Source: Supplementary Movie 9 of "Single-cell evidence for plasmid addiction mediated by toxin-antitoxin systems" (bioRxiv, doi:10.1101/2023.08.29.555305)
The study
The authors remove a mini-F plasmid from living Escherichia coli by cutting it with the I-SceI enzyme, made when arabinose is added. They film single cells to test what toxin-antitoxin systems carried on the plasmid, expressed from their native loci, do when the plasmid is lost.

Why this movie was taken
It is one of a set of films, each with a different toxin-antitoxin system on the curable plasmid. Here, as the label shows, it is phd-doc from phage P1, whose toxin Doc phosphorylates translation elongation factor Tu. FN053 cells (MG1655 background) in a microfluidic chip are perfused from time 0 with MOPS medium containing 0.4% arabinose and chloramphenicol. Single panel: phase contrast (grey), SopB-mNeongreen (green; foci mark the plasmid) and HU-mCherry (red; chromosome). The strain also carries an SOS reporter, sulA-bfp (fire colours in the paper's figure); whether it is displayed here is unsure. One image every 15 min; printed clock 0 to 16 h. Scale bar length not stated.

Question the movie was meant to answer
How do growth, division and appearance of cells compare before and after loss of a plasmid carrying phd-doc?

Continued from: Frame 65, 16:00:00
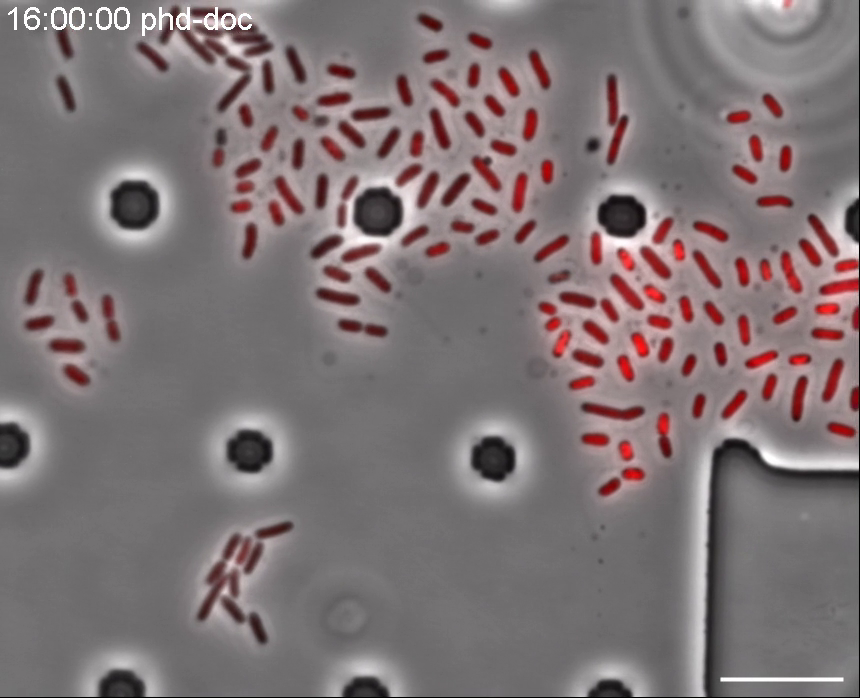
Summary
Mini-F carries phd-doc, so while it is present *E. coli* keeps replacing Phd, the unstable antitoxin that holds Doc in check. At 0 h the cells carry SopB foci along their nucleoids and are healthy short rods. I-SceI then destroys the plasmid. Foci-free cells are common by 1 h, and by 2 h only a few cells keep foci. Cured cells at first keep growing, about 1.8-fold in area between 1 and 2 h, presumably on inherited Phd. Growth slows to about 1.3-fold between 2 and 3 h and has essentially stopped by 3 h 30 min to 4 h, with some late divisions and late-cured cells stopping last. This fits Phd being degraded (by ClpXP in other work) and freed Doc phosphorylating EF-Tu, though the movie reports neither step. Cells then stay short and mostly dark for about 12 hours, while HU-mCherry dims. Pale bleb-like spheres swell beside a few cells from about 6 h, a minority turn pale from about 6 h 30 min, and some lose HU-mCherry from about 12 h 30 min. No lineage visibly resumes growth by 16 h.

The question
The movie answers this well for growth and appearance. Before loss (0 h), cells divide as short rods with segregating nucleoids. After loss (1 to 2 h), they keep growing and dividing for roughly an hour or two, then stop elongating and dividing without filamenting (2 h to 4 h). The 7 h 45 min, 11 h 45 min and 16 h frames show lasting arrest: group sizes hold, nothing elongates, most cells look intact, and a minority bleb, leak or empty. In the study's empty-plasmid control movie, cells lose their foci on a similar schedule but keep multiplying until they fill the field by about 8 h. The arrest is therefore tied to the phd-doc plasmid; curing itself is excluded, and chloramphenicol too if both films used the same medium. That Doc acts through EF-Tu is known from other work [PMC5851678], not shown here. Viability is also untested.

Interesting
First, smooth pale spheres grow beside at least two sites, one of them next to a cell that gained a polar SopB spot and then paled. They resemble bodies in the tacAT movie, so translation-blocking toxins may share an effect on the envelope. I am confident of the spheres, less so of their source, because attachment is not resolved. A membrane dye would show whether they bud from cells.

Second, a few arrested cells lose phase density yet keep HU-mCherry for hours, whereas others empty within about half an hour. Envelope failure may therefore take different routes, with HU held by retained DNA in some cells. I am confident of the difference, not the cause. A membrane-impermeant dye plus a DNA stain would test it.

Third, at least three arrested cells gained small SopB spots between 4 h and 6 h 15 min, long after curing. Two then paled, but the earliest stayed dark to the end. This could be protein aggregation; rescued plasmid seems unlikely without regrowth, and the spots fade over hours. With so few cells, confidence is low. An aggregation marker such as IbpA and an independent plasmid label would decide.

